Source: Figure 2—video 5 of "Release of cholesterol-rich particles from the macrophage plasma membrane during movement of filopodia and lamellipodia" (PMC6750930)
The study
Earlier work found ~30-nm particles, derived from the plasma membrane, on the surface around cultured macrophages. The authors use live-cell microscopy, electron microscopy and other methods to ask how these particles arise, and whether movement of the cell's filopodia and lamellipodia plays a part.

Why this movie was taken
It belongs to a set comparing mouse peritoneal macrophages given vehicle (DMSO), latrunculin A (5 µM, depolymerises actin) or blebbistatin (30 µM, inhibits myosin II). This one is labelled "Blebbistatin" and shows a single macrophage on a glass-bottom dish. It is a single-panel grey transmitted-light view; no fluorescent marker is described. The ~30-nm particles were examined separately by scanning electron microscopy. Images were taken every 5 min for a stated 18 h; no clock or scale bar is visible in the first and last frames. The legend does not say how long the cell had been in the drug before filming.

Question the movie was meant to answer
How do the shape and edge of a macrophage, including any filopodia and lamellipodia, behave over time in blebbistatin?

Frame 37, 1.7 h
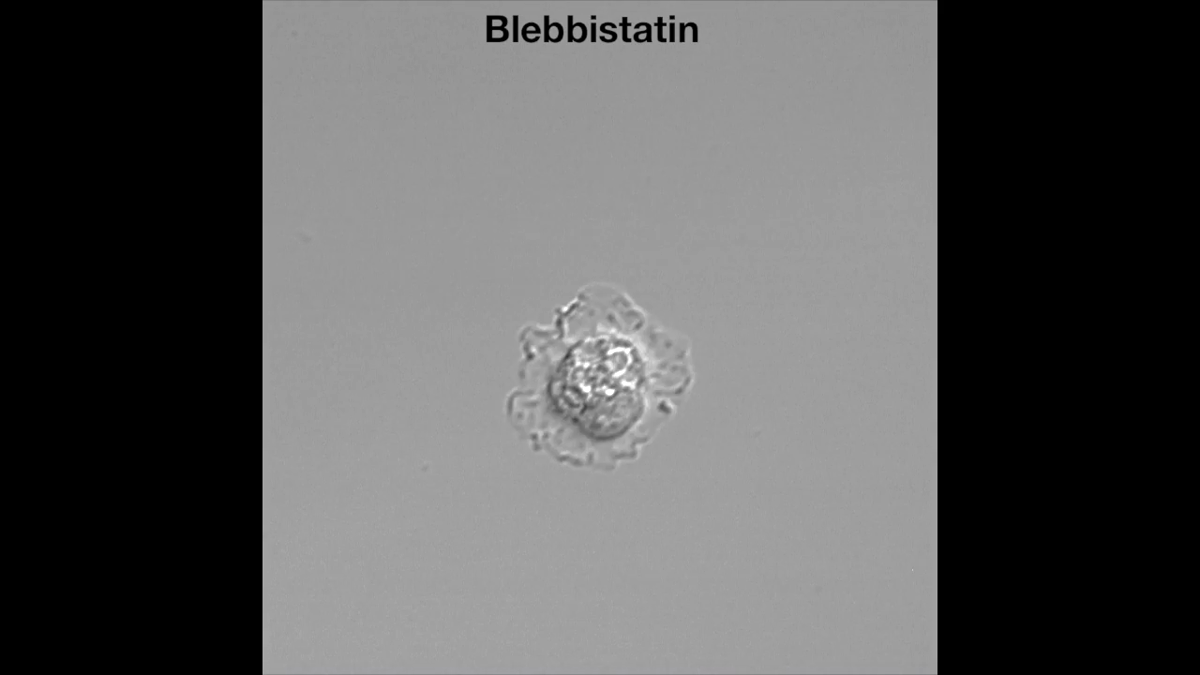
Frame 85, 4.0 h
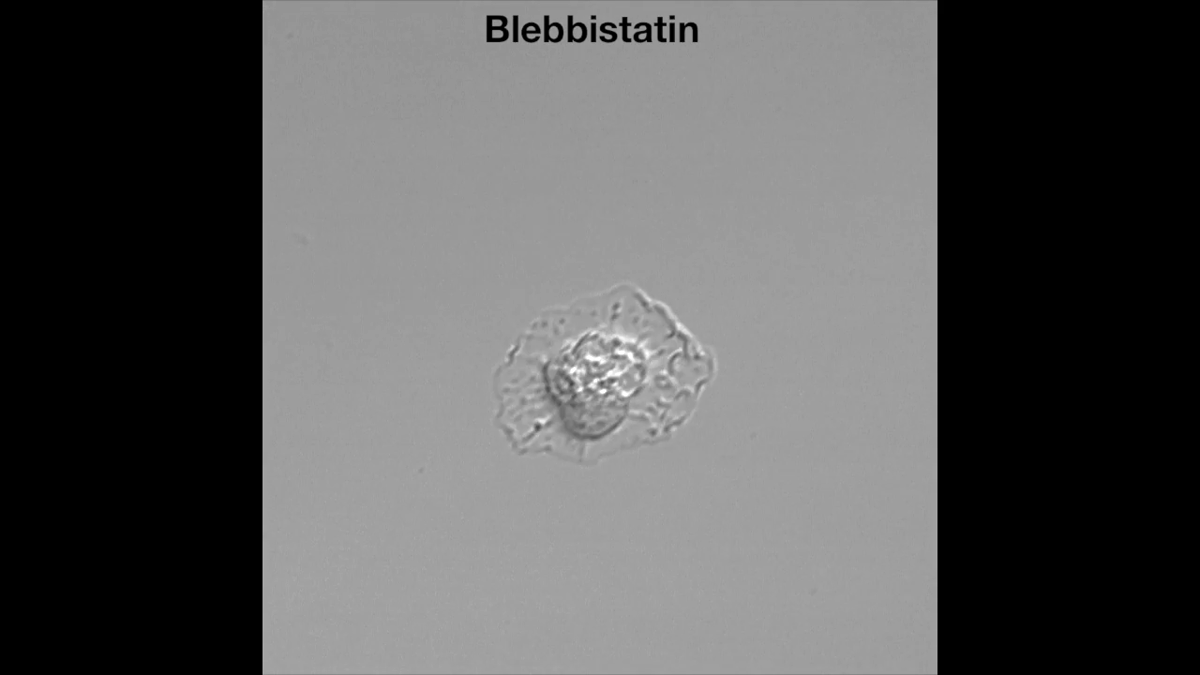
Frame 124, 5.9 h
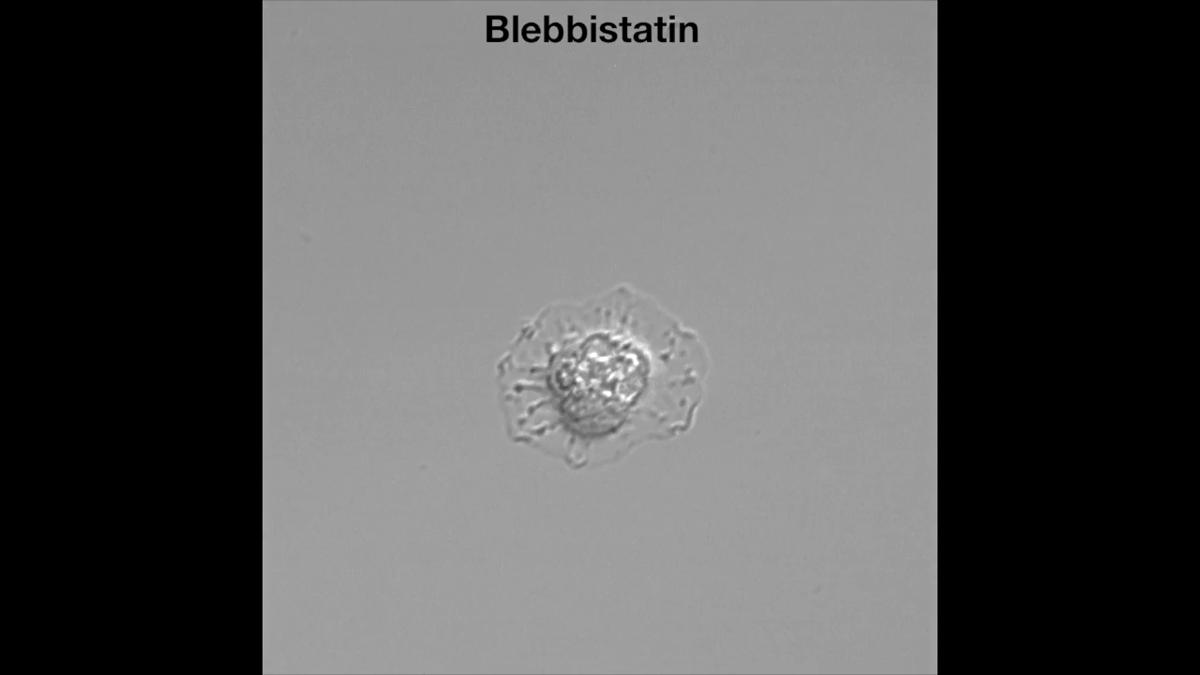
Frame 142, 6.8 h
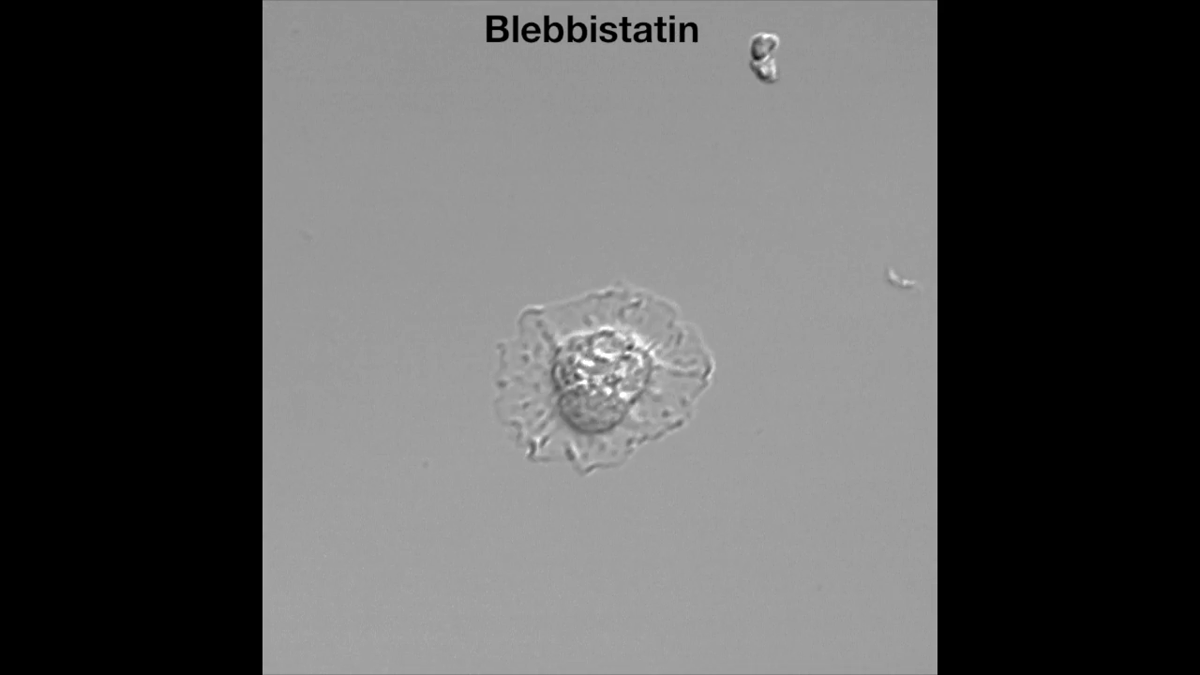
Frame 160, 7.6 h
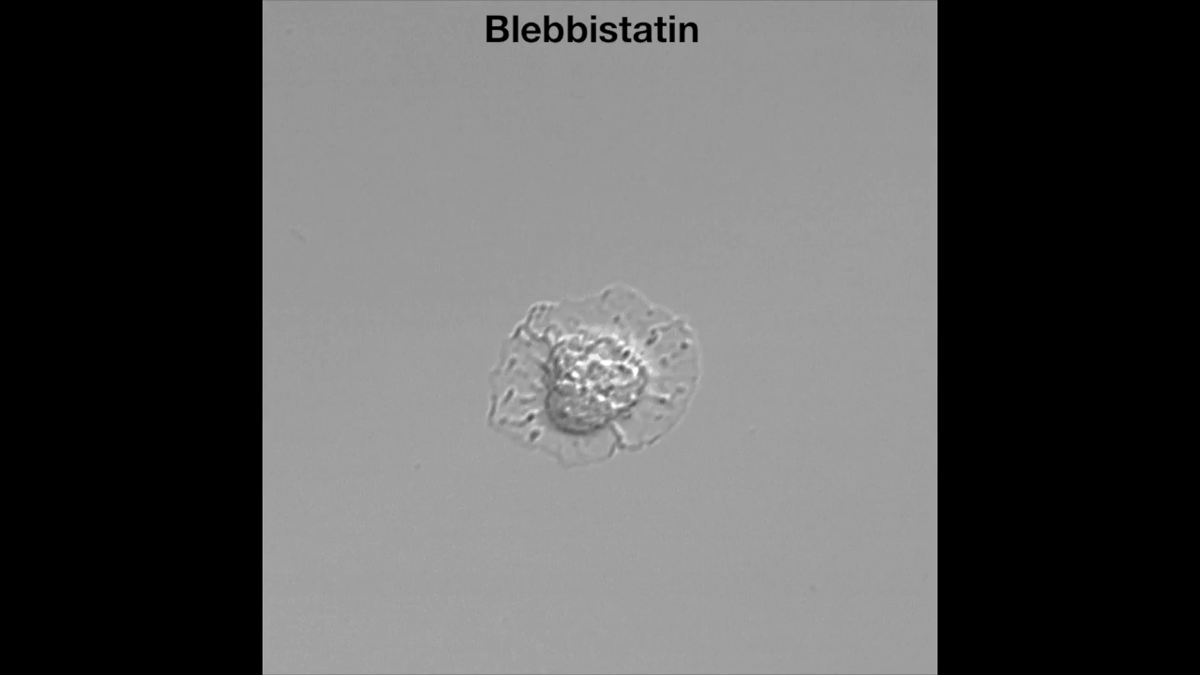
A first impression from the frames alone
The nucleus-vesicle axis turns slowly in one direction while the cell stays put. The notes treat internal asymmetry as fixed, but the sheets suggest that it turns. The smooth domain lies at the lower body and slightly to one side at about 1.5 h, directly below the vesicles around 3-6 h, toward the opposite side by about 10 h, and further that way by 14-17.5 h. By eye this is roughly a quarter turn or a little less, always in the same sense, and not tracked cell travel. Nuclear rotation is known in other cells and is often attributed to microtubule motors such as dynein. With myosin II targeted, loss of actomyosin anchoring could let such forces turn the nucleus or the whole organelle mass; this is inference. A nucleus sliding round a fixed organelle cluster, or vesicles being repacked around it, could look the same.

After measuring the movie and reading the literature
A stationary macrophage's insides slowly turn together
In the one macrophage of this movie, which stays in place under a myosin II inhibitor, the nucleus-like region and the vesicles beside it turn clockwise by roughly 56 to 104 degrees depending on the method, but measured cells in untreated movies turn too, so the drug cannot be credited.

Said first: the tests the proposed cause needs (a motor inhibitor, labelled nucleus and centrosome, matched spread untreated cells) cannot be run here, and the nearest control goes against it: 2 of 2 measured DMSO cells also show net turning.

The turning itself is real in 1 of 1 cell. The smooth domain, probably the nucleus though unlabelled, lies at lower right of the cell body early on, directly below the vesicles by about frame 74, and at lower left from about frame 290. Marked by eye at 24 times, its direction goes from 61 to 140 degrees, a net clockwise turn of 77 degrees. It moves in bouts with small reversals, so "always in the same sense" is too strong. A glass speck stays fixed, excluding camera rotation.

What turns is more informative. Matching image texture between successive times gave +56 to +102 degrees for the whole body depending on method, and the sign flipped on reversing the movie. The granular region alone gave +104 and the smooth domain alone +58. A nucleus sliding round a fixed vesicle cluster is therefore unlikely. The measures do not agree perfectly: the marked axis is flat after about frame 290 while texture still turns about 18 degrees, and early vesicles look still by eye though registration says they turn. The best reading is that nucleus and vesicles turn together as a loose unit; rolling out of plane and repacking may contribute.

In the second blebbistatin movie 2 of 2 cells turn the same way but less, about +21 to +32 and +45 to +57 degrees; the first is weak and its cell centre shifts. The DMSO cells give -72/-105 and -45/-42 (forward run and sign-corrected reverse run). 0 of 4 latrunculin cells can be measured. Three blebbistatin cells sharing a sense has a 1 in 4 chance. Nothing here tests dynein or actomyosin anchoring.

Only 126 distinct images exist; at 5 min that is 10.5 h rather than the stated 18 h, so rates are uncertain.

The source passages retrieved and Figure 2 concern particle release and edge movement; the reporting form has no match; other figures were not opened. The nearest paper I opened reports nuclear rotation in Caco-2 cells, proposed to be actomyosin-driven. What is left as new is one measured macrophage example of a familiar behaviour. A nuclear dye with labelled lysosomes in matched, spread, non-migrating DMSO and blebbistatin cells would decide whether the drug matters.

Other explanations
Nucleus sliding round a fixed vesicle cluster: 10%. For: in frames 2-62 the upper-right hook looks almost still by eye while the smooth domain shifts. Against: the granular region registered alone turns at least as much, including early.
Vesicle repacking or changing visibility of the nucleus: 12%. For: vacuoles change shape, and the two regions give unequal turns (+104 vs +58). Against: whole-body texture still correlates at about 0.7 at every lag, and reversing the movie reverses the sign.
Out-of-plane roll or tilt of the dome as sole cause: 10%; could also contribute; no z data.
Stage or camera rotation: under 1%; a glass speck is fixed.
DIC shading bias: under 3%. A fixed shadow favours no rotation, and a feature insensitive to shading sign also gives +56 to +84.
Within the best explanation, undirected drift is as good as directed turning: one cell, with reversals, and three blebbistatin cells share a sign by chance 1 time in 4.

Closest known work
Nearest opened: PMC6237597 (by search terms), a hypothesis paper that says rotational motion of the nucleus was observed in Caco-2 epithelial cells and appears to be driven by actomyosin. Same: nuclear rotation in a cultured cell. Differs: confluent epithelium, actomyosin proposed as the driver, no match for blebbistatin or dynein, no macrophage. What is left as new: a measured turn of nucleus-like domain plus vesicles in one non-travelling macrophage under blebbistatin.
PMC2850381 (abstract only): BICD2, dynein and kinesin-1 position nucleus and centrosome at mitotic entry. Same: microtubule motors act on the nucleus. Differs: G2 positioning, not slow rotation.
From memory only, not found: dynein-linked nuclear rotation in fibroblasts and nuclear rotation with actin flow in patterned cells. Leads, not tests. Eight searches found no report of nuclear rotation in macrophages under blebbistatin, but the index matched poorly, so the absence is weak.

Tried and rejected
Automatic texture-centroid axis: rejected, arrows often missed the smooth domain. Most background specks: too faint; one clear speck used.
Latrunculin cells, forward/reverse sums: -66/-36, +120/-105, +39/+36, -84/+75, median r 0.42-0.49. Two of four flip sign properly, two do not; the match is too poor to call turning or its absence, so there is no negative control.
DMSO cells: -72/+105 (r 0.67) and -45/+42 (r 0.61). These count against a drug-specific effect; the first has as good a match as the main cell and its tracked centre moved only about 13 px.
Second blebbistatin movie: left cell +32, +21/-30, with 11 positive and 7 negative steps and a tracked centre that moved about 46 px, so it is weak and not strictly stationary; right cell +52 (one match r 0.23), +57/-45 (r at least 0.77). By eye I first took this movie's axis as fixed.

